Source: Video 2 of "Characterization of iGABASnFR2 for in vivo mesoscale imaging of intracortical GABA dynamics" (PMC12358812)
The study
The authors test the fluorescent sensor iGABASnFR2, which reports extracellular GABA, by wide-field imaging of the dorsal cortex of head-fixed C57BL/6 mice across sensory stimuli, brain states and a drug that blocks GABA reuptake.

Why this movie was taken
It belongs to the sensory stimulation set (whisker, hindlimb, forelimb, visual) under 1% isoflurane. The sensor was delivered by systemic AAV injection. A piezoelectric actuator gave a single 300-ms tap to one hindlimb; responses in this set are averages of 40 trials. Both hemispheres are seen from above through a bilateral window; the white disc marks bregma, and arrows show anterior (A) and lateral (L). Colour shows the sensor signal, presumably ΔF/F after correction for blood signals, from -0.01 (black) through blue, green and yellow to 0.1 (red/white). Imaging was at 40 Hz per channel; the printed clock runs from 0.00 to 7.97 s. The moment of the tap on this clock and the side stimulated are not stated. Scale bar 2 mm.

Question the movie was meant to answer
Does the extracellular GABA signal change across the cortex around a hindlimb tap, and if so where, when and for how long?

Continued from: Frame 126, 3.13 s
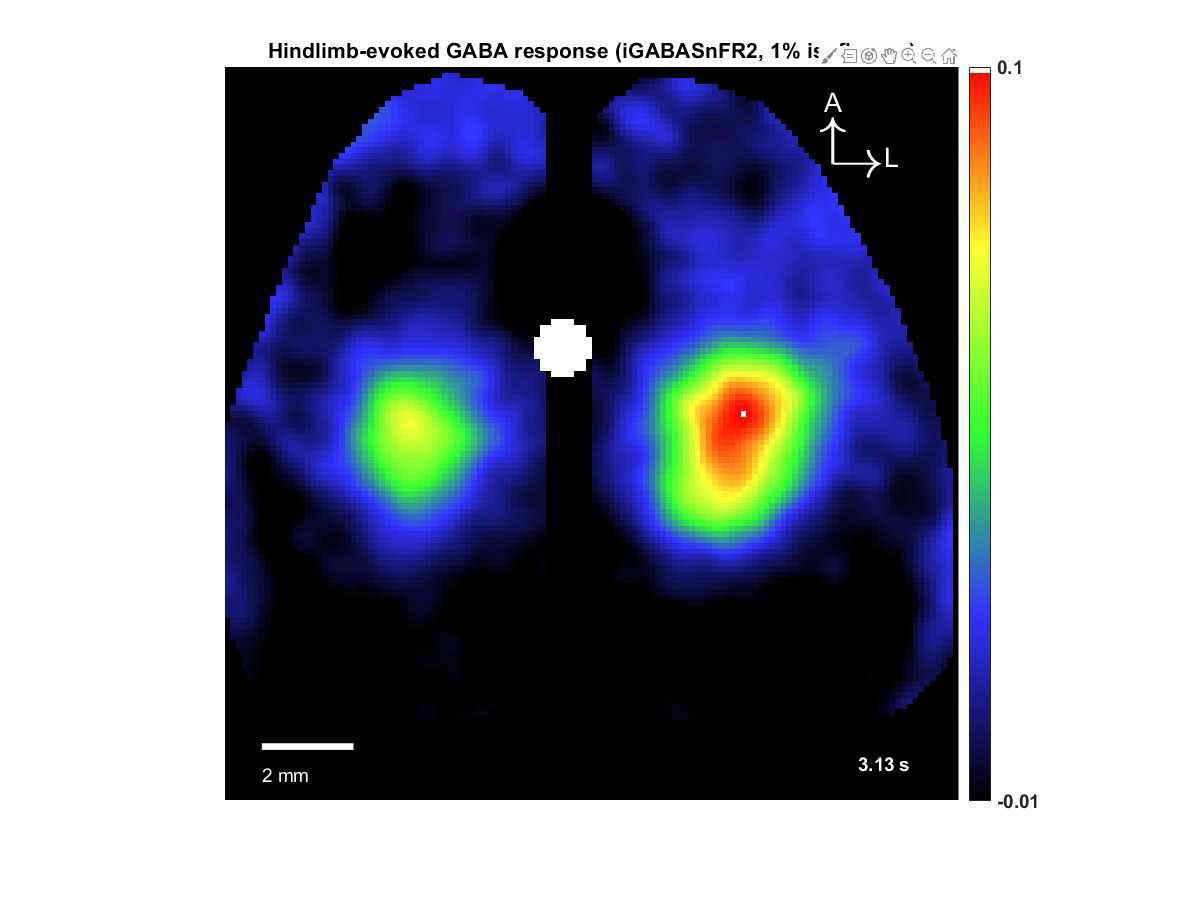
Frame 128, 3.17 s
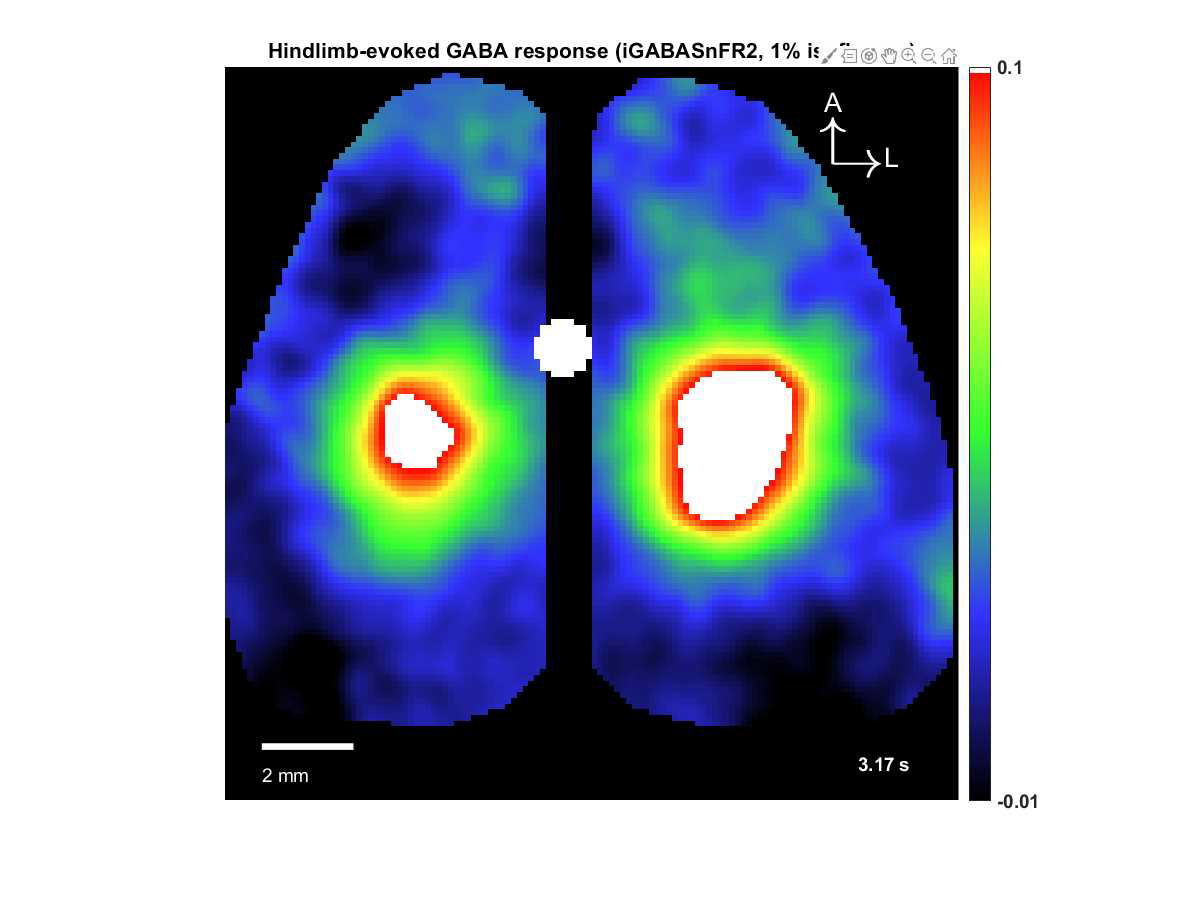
Hindlimb cortex on both sides is still releasing GABA faster than it can be cleared. Within 50 ms the right focus grows from a single point at 0.1 into a broad area above the scale's ceiling, and the left focus crosses 0.1 too. The left passes every level from 0.02 to 0.095 about 25 ms after the right and climbs at nearly the same rate. A weaker response that began simultaneously should fall further behind as it rises, so the steady lag favours delayed recruitment, probably through callosal axons; only a lower hidden start beneath the floor on the left could imitate it. Saturation hides whether the right is still accelerating.

Both foci widen around nearly fixed centres. GABA diffuses only micrometres in this time, so the spread must reflect more interneurons being recruited along axons, plus light scatter and a stronger signal exposing the edges.

A weaker rise extends forward from the right focus, probably into motor cortex, which somatosensory cortex excites. Some of it may be a widespread increase, since frontal and much of posterior cortex also climb. That posterior rise gives no support to surround suppression, while a left anterolateral patch remains near the floor.

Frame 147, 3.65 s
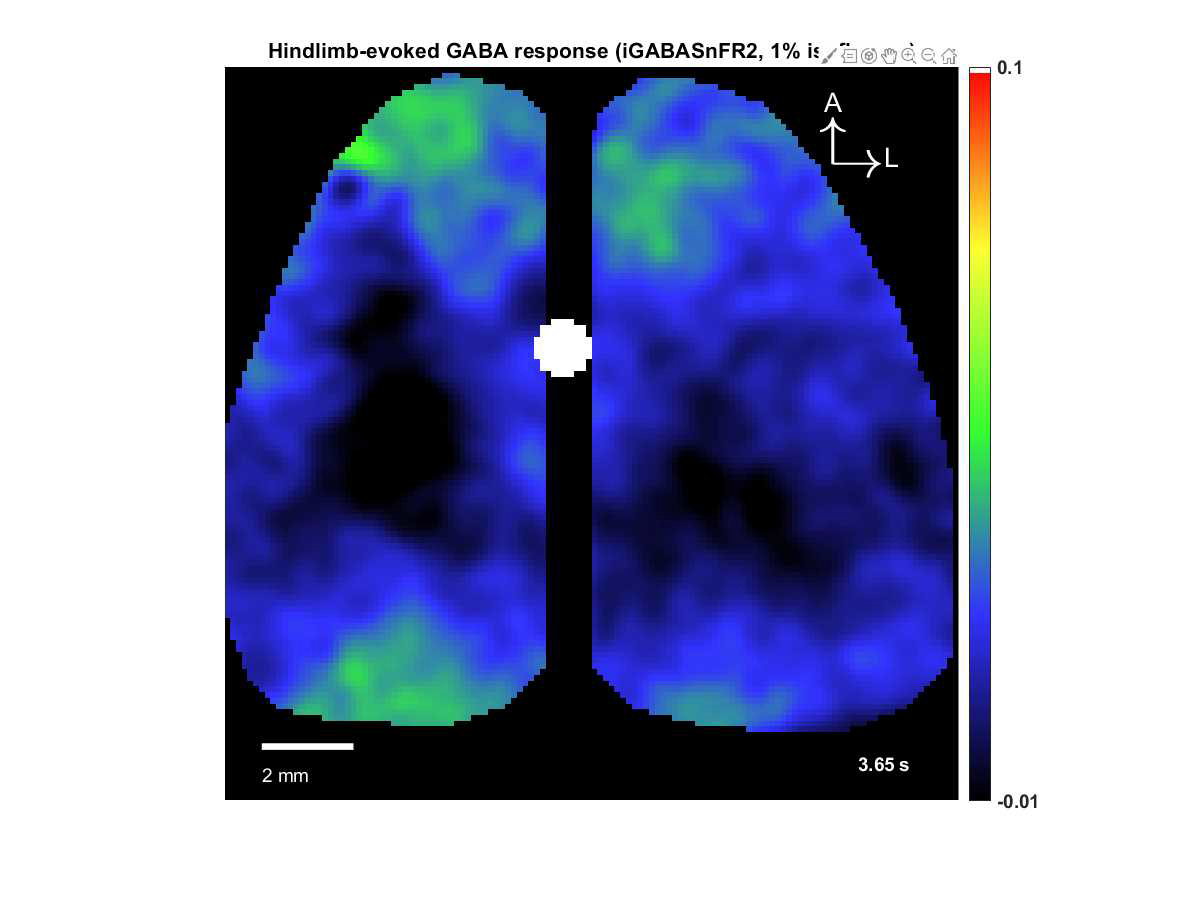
Extracellular GABA in hindlimb cortex peaks, then collapses back to baseline. The areas above the ceiling keep growing until about 3.30 s on the right and 3.33 s on the left, while a weaker rise spreads through frontal and medial posterior cortex on both sides and peaks near 3.38 s. Posterolateral cortex and the left anterolateral patch lag, so this is not a uniform frame-wide offset. Taking over 100 ms to spread, it could be a tap-evoked up state recruiting interneurons through local and long-range axons; touch evokes such cortex-wide waves in mice under isoflurane (PMC9722264).

The above-ceiling areas start shrinking just after the 300-ms tap should end, near 3.28 s. By 3.40 s the right's is smaller than the left's, and from 3.43 s both foci fall together, losing about a quarter of their signal every 25 ms and merging into the surrounding cortex by 3.50 s. This is nearly as fast as the sensor can follow, its decay being about 70 ms in culture (PMC12999171), so release must have dropped sharply. The end of the tap, adaptation or a following down state could each explain this.

At 3.65 s both former foci sit near or below the floor, the left more extensively. Silenced interneurons or uncorrected blood absorption could cause this, but earlier flicker reached the floor too.

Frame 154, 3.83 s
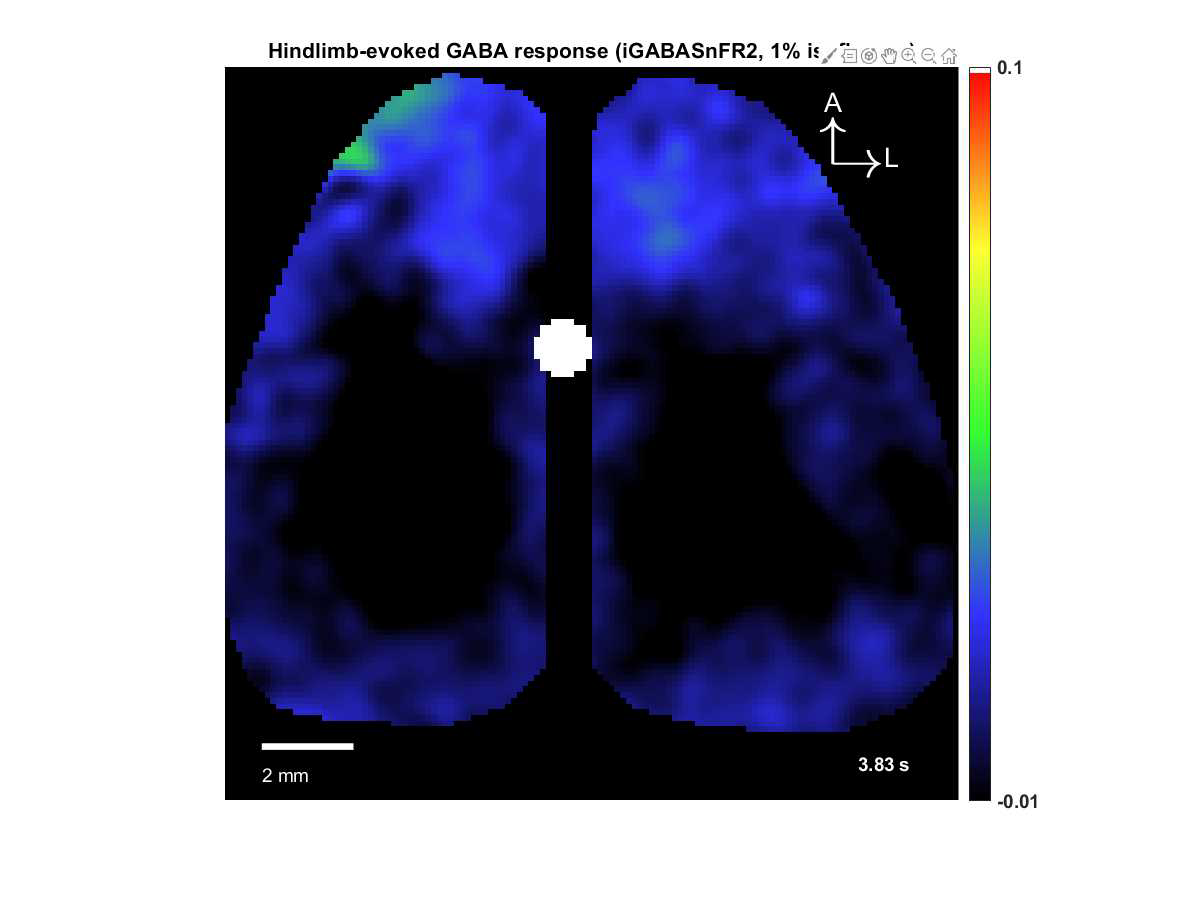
Hindlimb cortex on both sides goes into an undershoot rather than settling at baseline. The sensor signal falls below the scale's floor over the former response foci, on the left mostly by 3.70 s. The right hemisphere follows more gradually, and by 3.83 s two roughly mirrored low zones cover much of central and posterior cortex. Because they persist and grow from the response sites, ordinary flicker, which I offered at 3.65 s, now looks a weaker explanation.

A post-response down state, silencing interneurons while clearance continues, is probably the better explanation for this early phase. Resting extracellular GABA is about 0.2–2.5 µM and the sensor is half-saturated on cells near 6 µM (PMC12999171), so a fall could be detectable. The study's forelimb recording, with a lower floor, shows a similar bilateral dip that reaches −0.04 and is mostly over by 1.1 s after its stimulus; its whisker recording loses signal in these limb areas within 0.4 s. Dilating vessels rarely act so quickly, and touch-evoked blood responses are very small under 1% isoflurane (PMC7317444). Incomplete blood correction or filtering cannot be excluded.

Frontal cortex and the posterior margins stay above the floor but also decline, so a shared drift probably contributes. The floor conceals the undershoot's depth.

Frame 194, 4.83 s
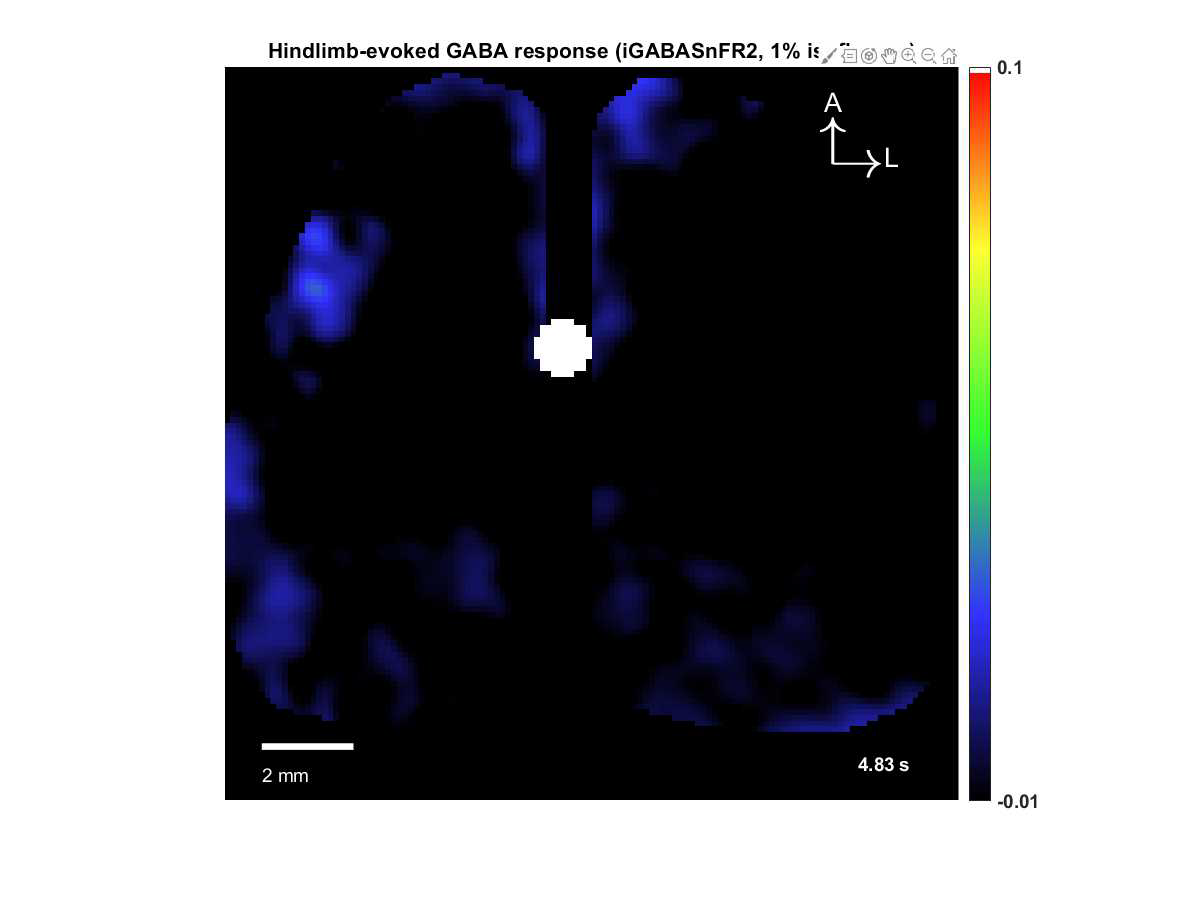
The sensor signal's undershoot spreads abruptly from hindlimb cortex to nearly the whole dorsal cortex, then begins a slow, patchy recovery. Between 3.83 and 3.92 s almost everything behind bregma falls below the floor and frontal cortex mostly follows. Frontal cortex on both sides briefly regains signal near 4.05 s, while the former foci stay low, and loses it again by 4.15–4.20 s. By 4.33 s only traces remain at the margins. Weak signal then returns along the frontal midline from 4.50 s, and later in posterior and left lateral cortex.

The abrupt spread and the frontal rebound, each taking about 100 ms, are too fast for blood volume, so quick swings in release or shared noise must ride on the trough. The trough itself lasts far longer than the GABA rise. Its slow course could reflect incompletely corrected functional hyperaemia, although such responses are small under 1% isoflurane (PMC7317444); a prolonged down state with interneurons silent could contribute. The floor leaves its depth unknown, and in the study's forelimb recording this later phase is shallower than the early dip.

The strip beside the midline behind bregma, spared at 3.83 s, was gone by 3.90 s; it merely lagged, so it said nothing against a vessel artefact.

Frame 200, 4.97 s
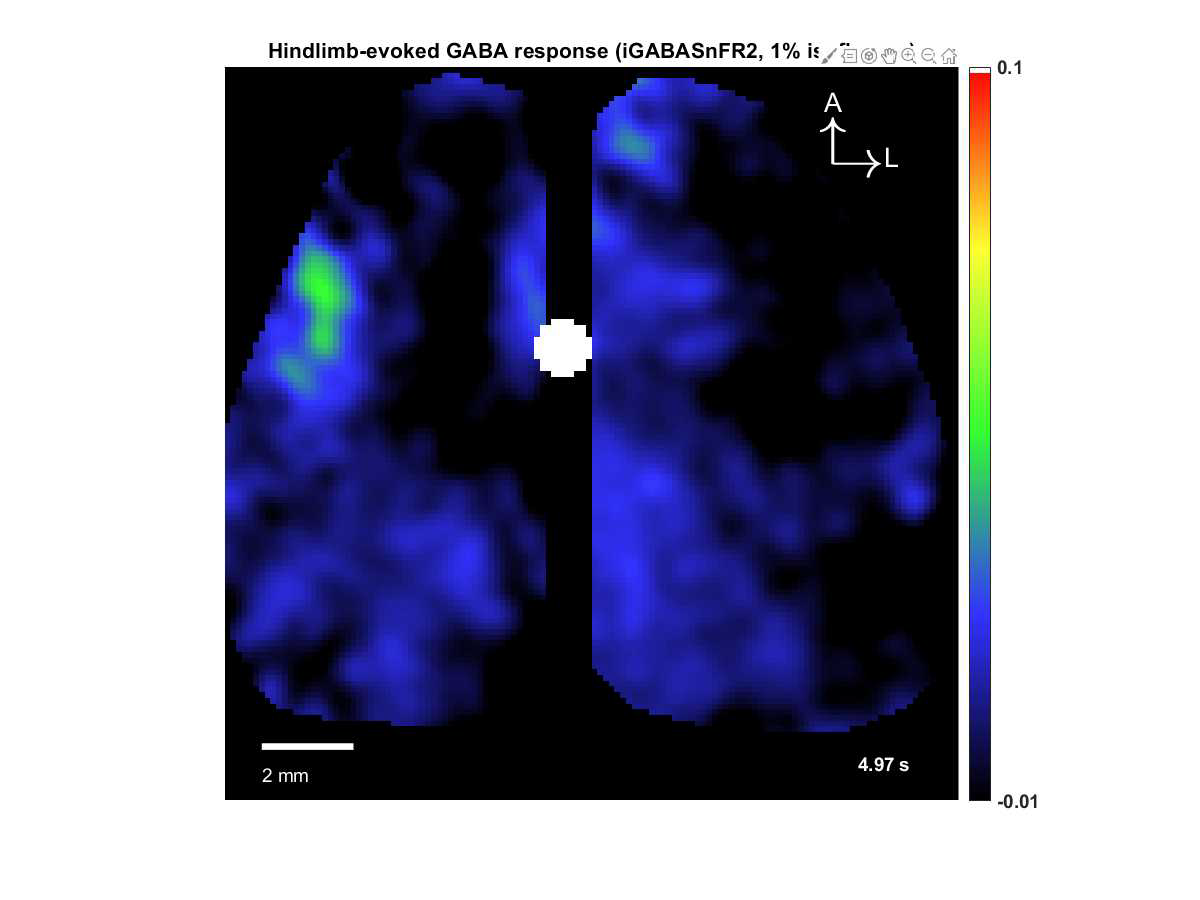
The cortex regains sensor signal in a rapid, widespread step, while left hindlimb cortex remains largely below the floor. Left lateral sensorimotor cortex leads: its existing patch strengthens from about 4.88 s and elongates backward, reaching about 0.045, less than half the tap response. Posterior cortex on both sides and right medial cortex then fill in together, with growth slowing after 4.95 s. Right lateral cortex lags.

Blood volume should not recover within 100 ms, so this rise is probably superimposed on the slow undershoot. A rebound up state about 2 s after the tap could recruit interneurons and release GABA broadly, surviving averaging if locked to the tap. However, similar left-weighted, bilateral swings occurred before the tap, so residual spontaneous activity or shared noise remains as likely. The lateral focus is not a second hindlimb response.

My "slow, patchy recovery" at 4.83 s was too smooth a description; the signal returns partly in abrupt steps.

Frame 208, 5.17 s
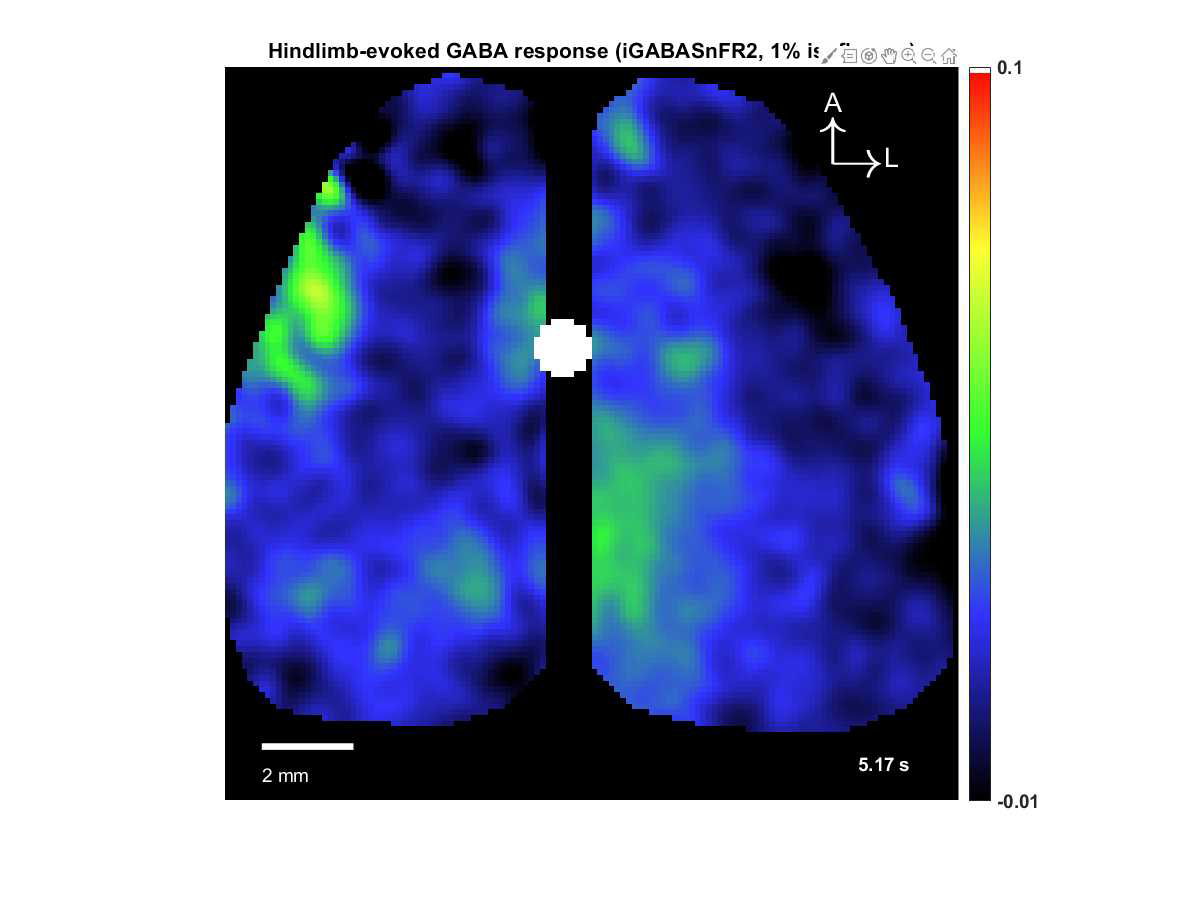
The cortex regains sensor signal almost everywhere in a second, larger step, now including left hindlimb cortex and right lateral cortex. The previous gain first recedes by 5.05 s, especially in left posterior and right lateral cortex, so it was a transient swing rather than part of a steady recovery. The signal then creeps up until 5.10 s, jumps by 5.15 s and barely grows after that.

A synchronised up state recruiting interneurons could release GABA this fast. However, most areas rise together while the existing pattern stays visible, which better fits a shared offset added to the slow recovery. Right medial posterior cortex, probably retrosplenial and neighbouring visual areas, gains more than its surroundings and reaches about 0.04, so some local release remains possible. The left lateral patch is strongest, near 0.06.

Neither former hindlimb focus re-forms, so this is not a repeat of the tap response. Left hindlimb cortex leaving the floor within about 50 ms suggests its remaining undershoot was shallow.

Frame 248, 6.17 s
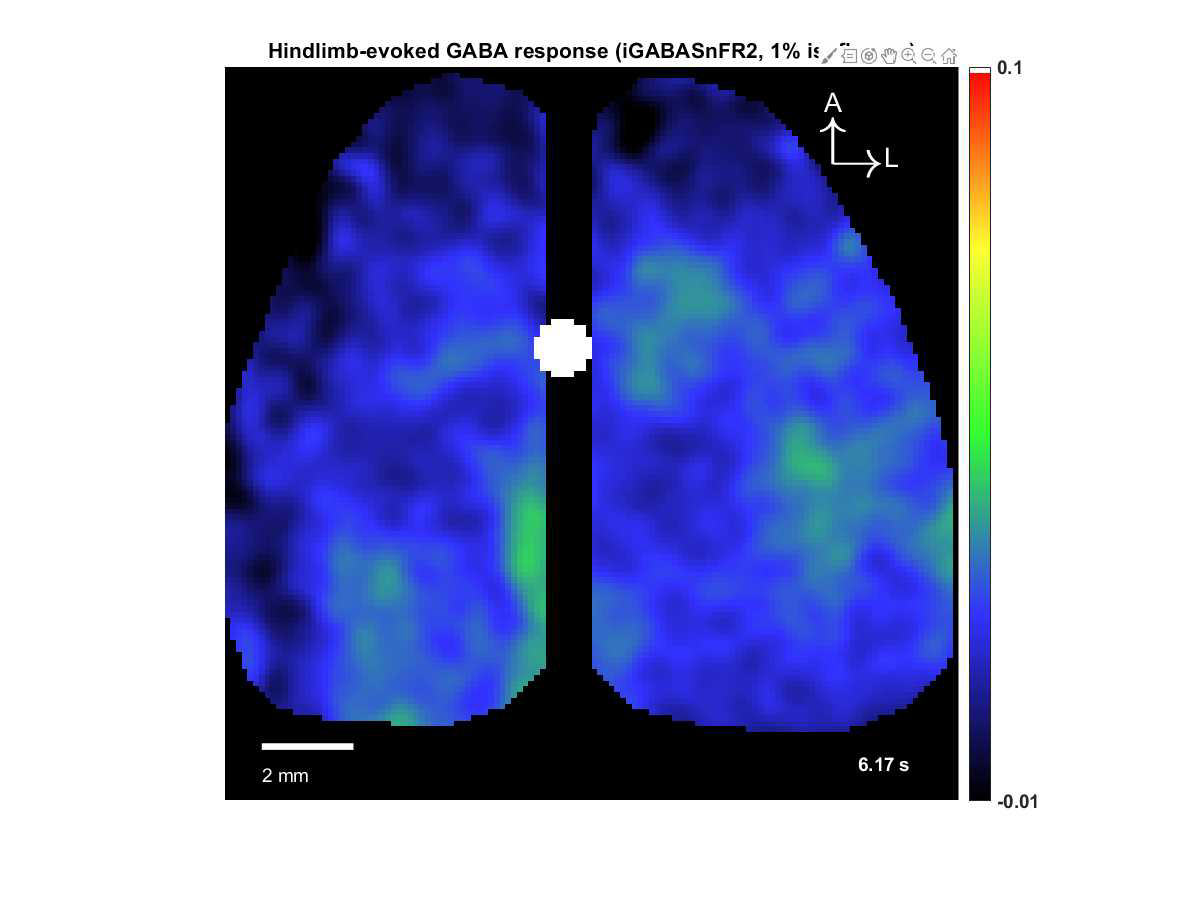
The cortex goes through two brief, widespread rises in sensor signal and ends near baseline, with most of the hindlimb areas above the floor. The slow undershoot has therefore largely lifted about 3 s after the tap, consistent with recovery of ongoing firing or of blood volume.

The first rise builds from posterior and right medial cortex at 5.35 s, peaks on both sides at about 5.45 s, averaging nearly 0.04 across the cortex, and has collapsed by 5.67 s. The second, at 5.85–5.93 s, is weaker and centred on medial cortex on both sides, then recedes by 6.00 s. Rebound up states recruiting interneurons could release GABA in such pulses, with clearance ending each one. Neither pulse rebuilds the paired hindlimb foci, so spontaneous activity or residual physiological noise remains possible.

Their different distributions weaken my shared-offset explanation at 5.17 s. A few points of left lateral cortex pass the 0.1 ceiling at 5.45 s, matching the tap response there only, but they sit beside the window edge; the patch mostly misses the second rise and ends partly at the floor, so movement or uneven blood correction may contribute.

